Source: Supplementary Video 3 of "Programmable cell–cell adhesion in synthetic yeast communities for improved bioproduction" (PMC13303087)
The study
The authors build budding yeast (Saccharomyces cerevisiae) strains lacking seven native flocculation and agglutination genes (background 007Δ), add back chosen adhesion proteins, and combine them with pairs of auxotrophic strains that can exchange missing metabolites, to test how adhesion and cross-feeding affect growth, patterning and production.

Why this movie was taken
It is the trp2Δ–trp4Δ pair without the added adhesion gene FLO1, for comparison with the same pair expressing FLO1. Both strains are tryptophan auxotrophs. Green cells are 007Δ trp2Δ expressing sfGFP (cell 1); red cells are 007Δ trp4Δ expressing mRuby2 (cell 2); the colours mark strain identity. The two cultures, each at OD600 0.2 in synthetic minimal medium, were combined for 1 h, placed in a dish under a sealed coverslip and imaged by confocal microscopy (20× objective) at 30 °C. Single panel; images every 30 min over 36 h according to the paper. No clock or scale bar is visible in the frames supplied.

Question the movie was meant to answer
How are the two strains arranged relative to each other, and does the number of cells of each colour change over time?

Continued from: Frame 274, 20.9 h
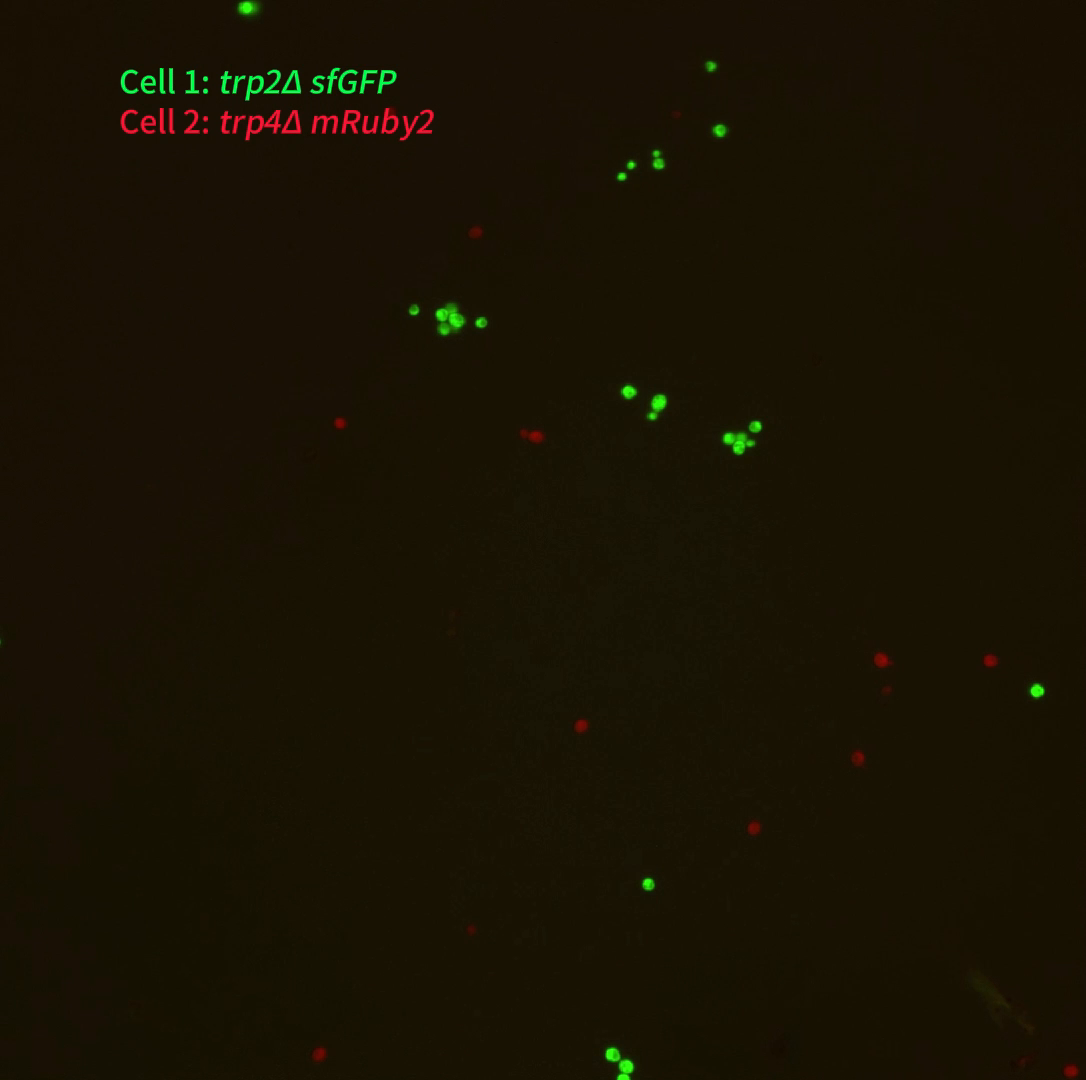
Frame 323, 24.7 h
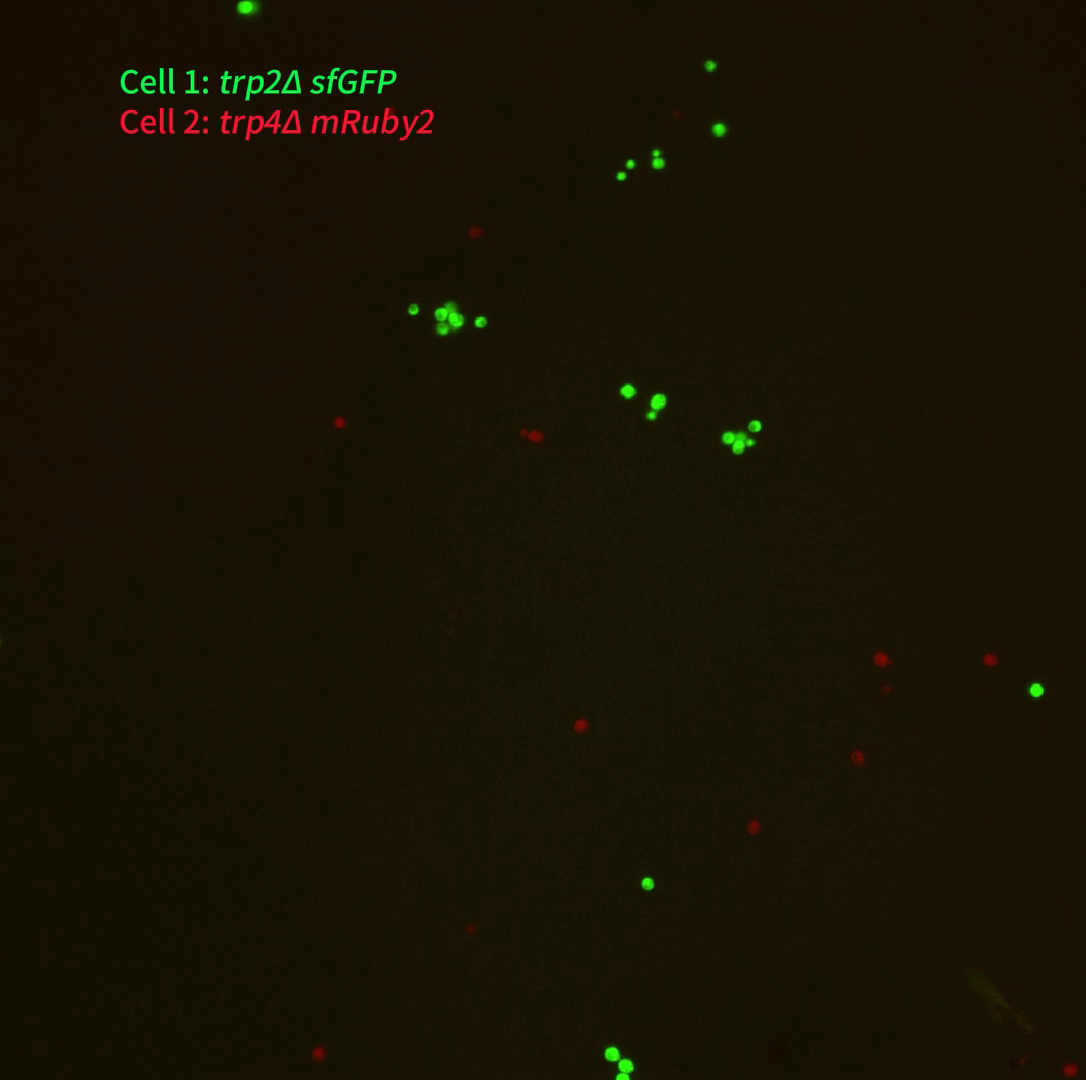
The trp2Δ strain has stopped dividing, but its cells are still gaining mass. For about eight hours no daughter has separated and no new bud has clearly appeared, although these cells were dividing at intervals of a few hours earlier. The largest cell has kept its present bud for over 15 h, longer than its first daughter stayed attached. Yet sfGFP across the trp2Δ cells rises by roughly another seventh here, and isolated cells and freed daughters keep enlarging. Several cells are therefore held up with buds, and some unbudded ones grow past the size at which siblings budded, so size alone is not what blocks Start.

Such uncoupling has several possible causes. Tryptophan may be enough for slow protein synthesis but not for a full cycle, perhaps because starved trp4Δ donors make or leak little anthranilate; cumulative light damage could block the cycle while synthesis goes on; and vacuole swelling could add volume without biomass. With so few cells in view, glucose exhaustion seems unlikely. The trp4Δ cells neither bud nor rupture, and most slowly dim.

Freed daughters stay put, which argues against steady fluid flow; earlier displacements were probably brief. The partners remain apart.

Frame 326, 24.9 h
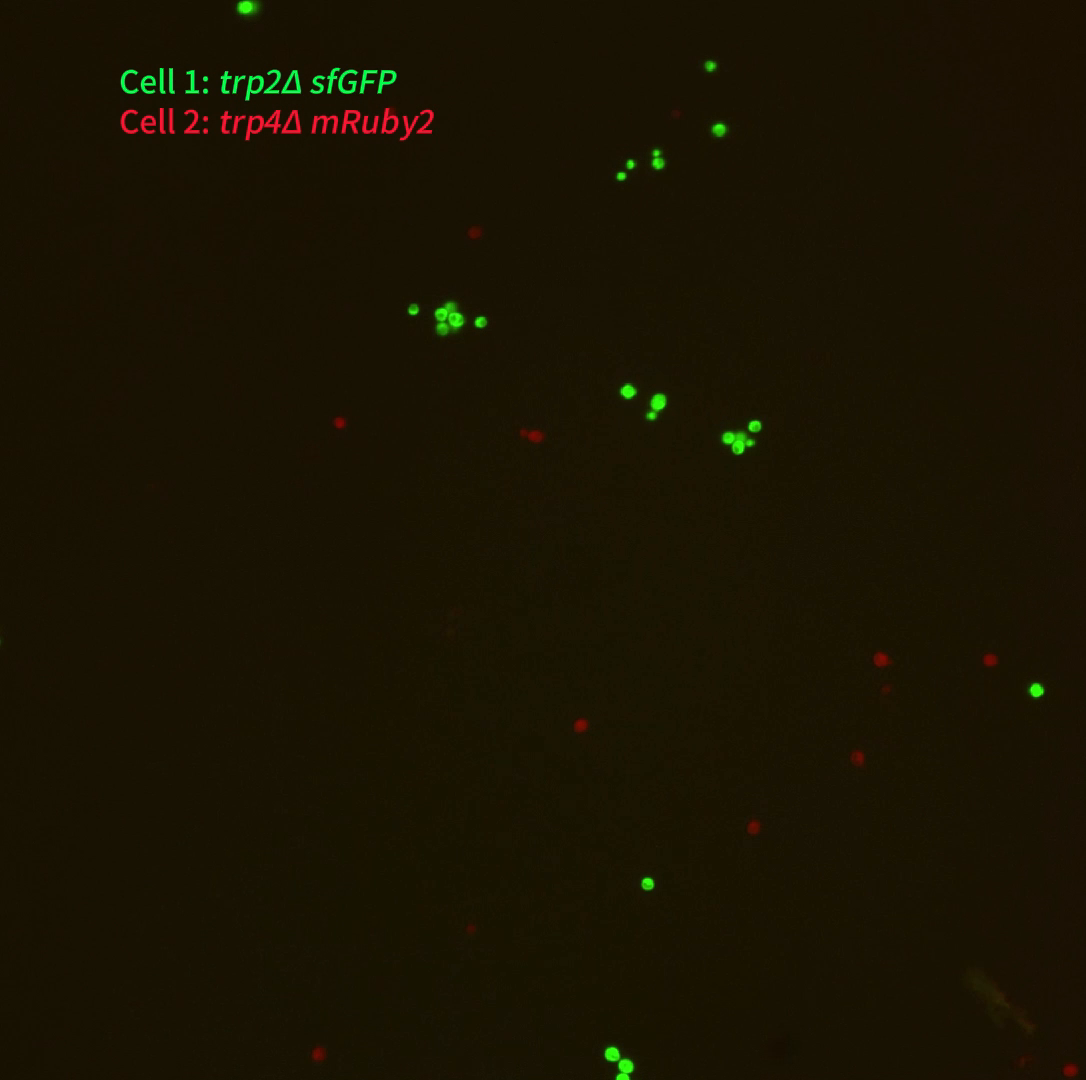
Neither strain divides over this one half-hour step: no trp2Δ daughter separates, no bud visibly changes, and the intact trp4Δ cells keep their mRuby2. A dark area, probably a vacuole, looks clearer in one trp2Δ cell of the large middle group, but a slight focus change explains this as well as vacuole enlargement during starvation.

The tally shows how one-sided and slow the gain has been. The trp2Δ strain has gone from about a dozen cell bodies to roughly 25, buds included, or about one doubling in a day, when prototrophs could manage around ten. Its summed sfGFP, however, has roughly tripled, so the cells have made more protein than their number suggests, although glow and focus inflate this. The trp4Δ strain has fallen from about sixteen bodies to around ten clearly marked ones, plus a few faint ones. One doubling alone could be paid for by stored tryptophan plus nutrients from ruptured cells. Continued sfGFP accumulation, a day after transfer, makes storage alone harder to accept and leaves anthranilate supply or recycling of existing protein. The strains remain unattached.

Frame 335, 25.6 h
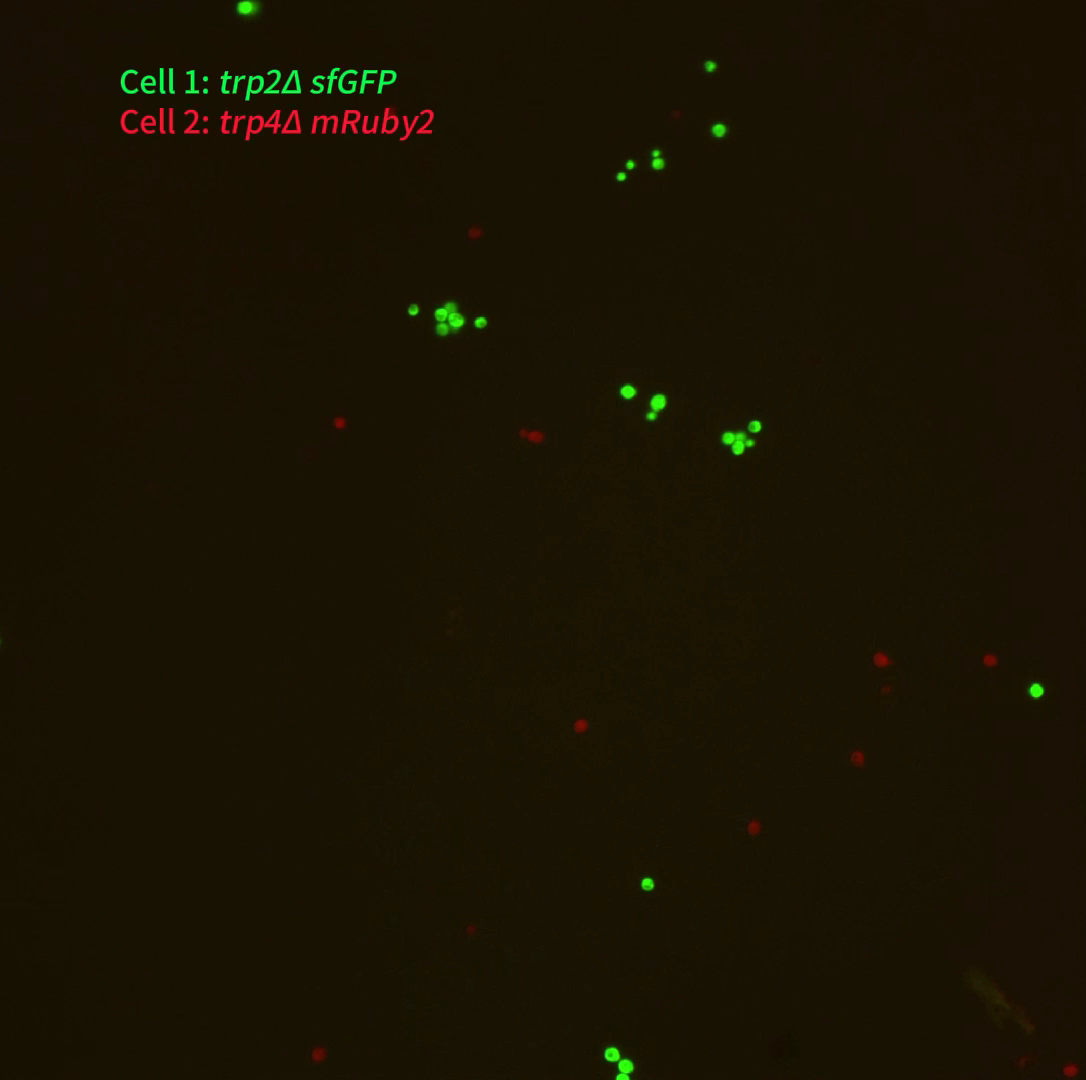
Neither strain resumes division over this half-hour step. The trp2Δ cells keep all their buds without release, and the trp4Δ cells neither bud nor lose further members. No trp2Δ daughter has separated for about nine hours, and the largest cell has carried the same bud for more than 16 h, so a lasting block in division fits better than slow cycling, though the frames cannot show whether it is reversible. It is not a full growth arrest, because sfGFP continues its slow rise.

The trp2Δ cell nearest a trp4Δ partner, only about four cell diameters away, still has no visible bud, but it has more than doubled its sfGFP and apparent area since the start. The other isolated trp2Δ cell, farther from any partner, is catching up after a later start. Proximity without attachment may therefore have brought growth forward without bringing division, although two cells cannot establish that and the partner may be inactive. Division has also left most trp2Δ cells beside their own kin, which probably compete for any anthranilate rather than supply it. Without FLO1, nothing visibly counters that clonal arrangement, and the strains remain apart.

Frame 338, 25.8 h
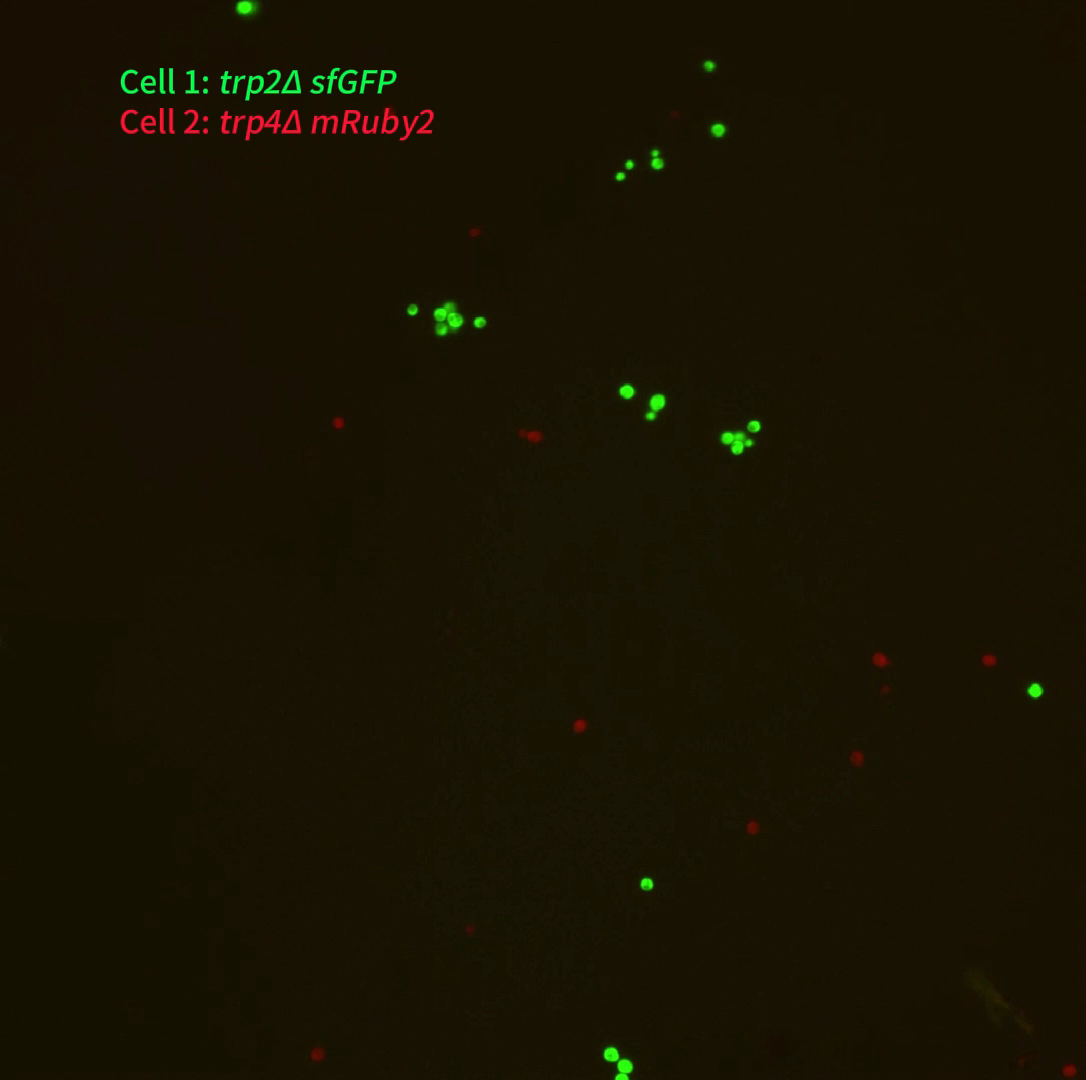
One trp4Δ cell fails in this half-hour step. The isolated cell above the large trp2Δ group loses about a third of its mRuby2 and shrinks, while the other trp4Δ cells dim by little more than a tenth at most and some not at all. A drop this sharp in a single cell points to damage in that cell, such as a leaking membrane or collapsing cytoplasm, rather than bleaching or a focus change, which would affect its neighbours too. It keeps most of its marker, so this is not the near-complete emptying seen in the earlier ruptures. Long tryptophan starvation is a likely cause, and cumulative light exposure could add to it.

The trp4Δ cell with a small attached body neither enlarges nor sheds it, so the presumed anthranilate donor still shows no sign of receiving usable tryptophan. The trp2Δ cells keep every bud without releasing a daughter and hold their positions relative to one another, consistent with no budding or separation to push them apart. The strains remain in separate, mostly same-strain patches.

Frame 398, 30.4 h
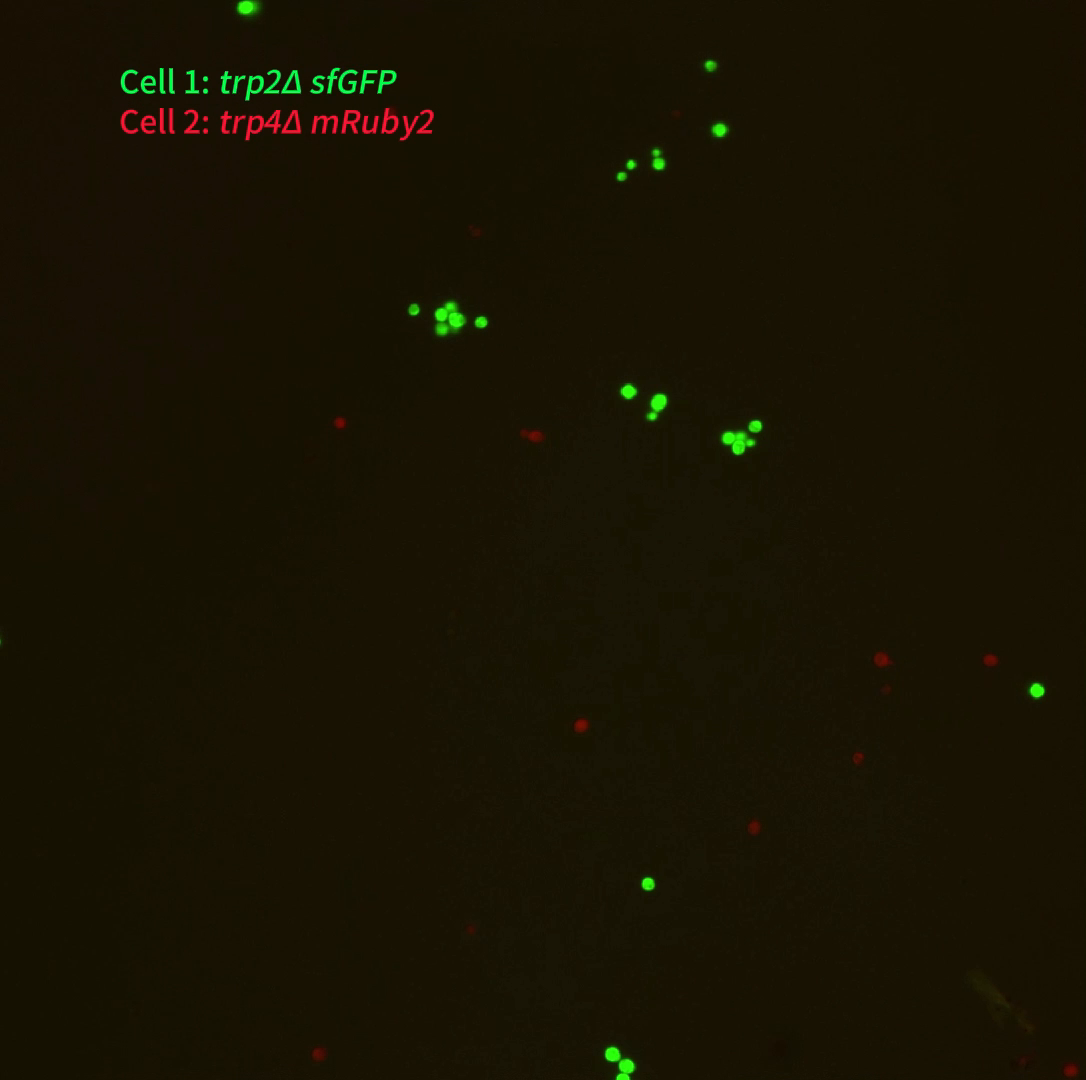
The trp4Δ strain loses more ground while the trp2Δ strain grows without dividing. The isolated trp4Δ cell above the large trp2Δ group, already failing at 25.8 h, keeps fading. A second one, among the scattered trp4Δ cells on the lower right, loses about two-fifths of its mRuby2, most of it by about 27.2 h, and shrinks to a ring with a darker centre. It has probably leaked or degraded its cytoplasm, or an enlarged vacuole has confined it to a rim, as starved yeast can do while recycling protein by autophagy. Most other trp4Δ cells dim by only a tenth or so over the interval and two hold their signal, so gradual bleaching or protein loss explains the background trend but not these two.

No trp2Δ daughter separates and no new bud is clear, so the halt in division now exceeds 14 h, and the largest cell has held its bud for about 22 h. Even so, trp2Δ sfGFP rises by about another seventh and cells keep enlarging, although the brightest are saturated in the display. If the failing trp4Δ cells released nutrients, they have not visibly restarted division. The strains remain apart.

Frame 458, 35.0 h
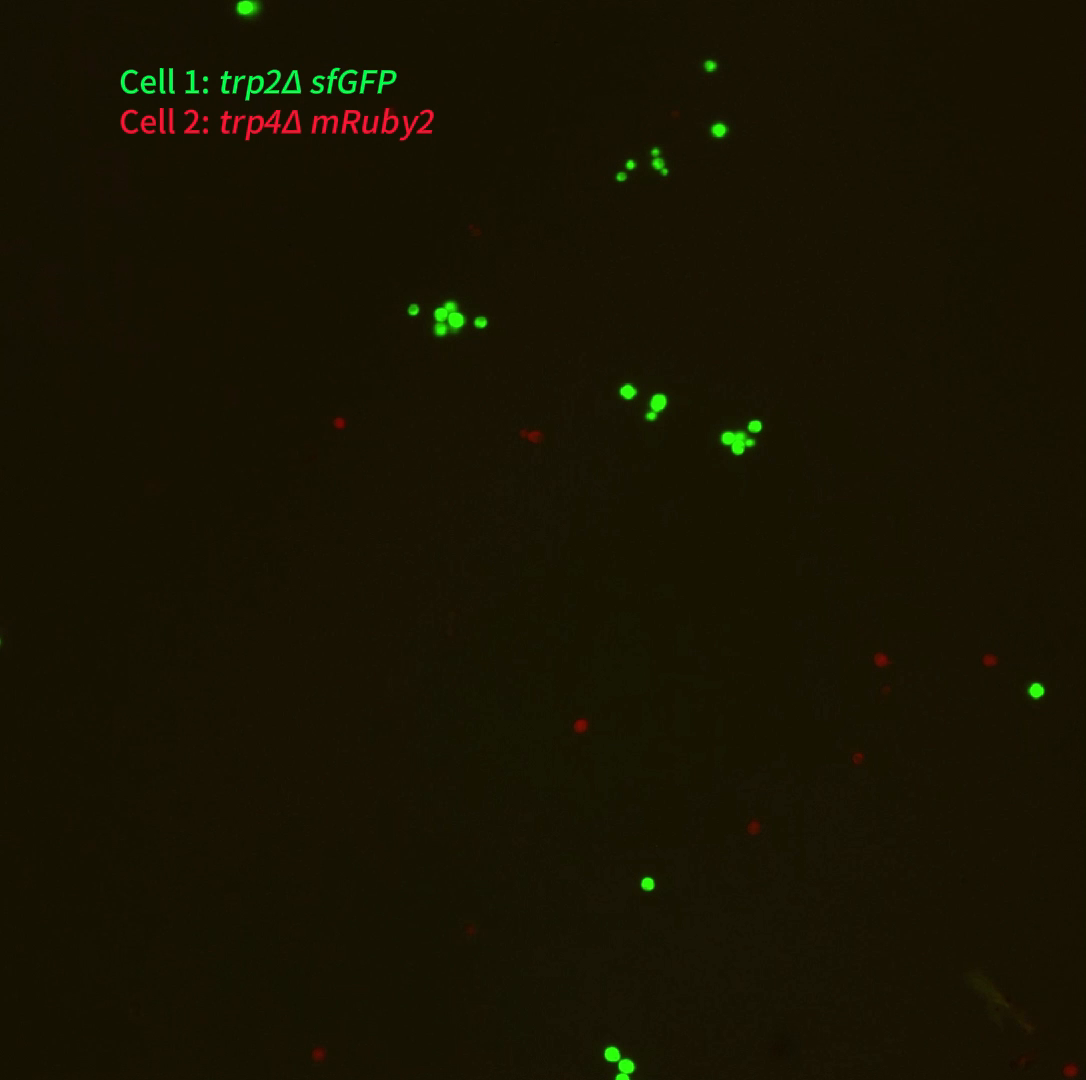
One small trp2Δ cell re-enters the division cycle. The small budding cell that freed daughters near 11 and 14 h puts out a second small sfGFP-marked body on the side away from its existing one: a hint by about 31 h, distinct by 32 h and larger at nearly every image until 35.0 h. Steady enlargement from nothing over about four hours fits a real bud better than an old one rolling out from behind its mother. The mother dims by roughly a tenth meanwhile, as it would if cytoplasm moved into the bud, though a focus change could contribute. The cell has therefore probably passed Start again, which makes its older small body an unseparated daughter. Residual anthranilate, tryptophan recycled by autophagy or nutrients from dying trp4Δ cells could pay for it.

The block in trp2Δ division is thus not permanent for every cell, and light damage has not disabled this one. Other trp2Δ buds are retained; the largest cell's has lasted about 27 h, brightening slowly without release. The trp4Δ cells show no growth and most are dimmer, so the activity is one-sided, and the strains remain unattached.

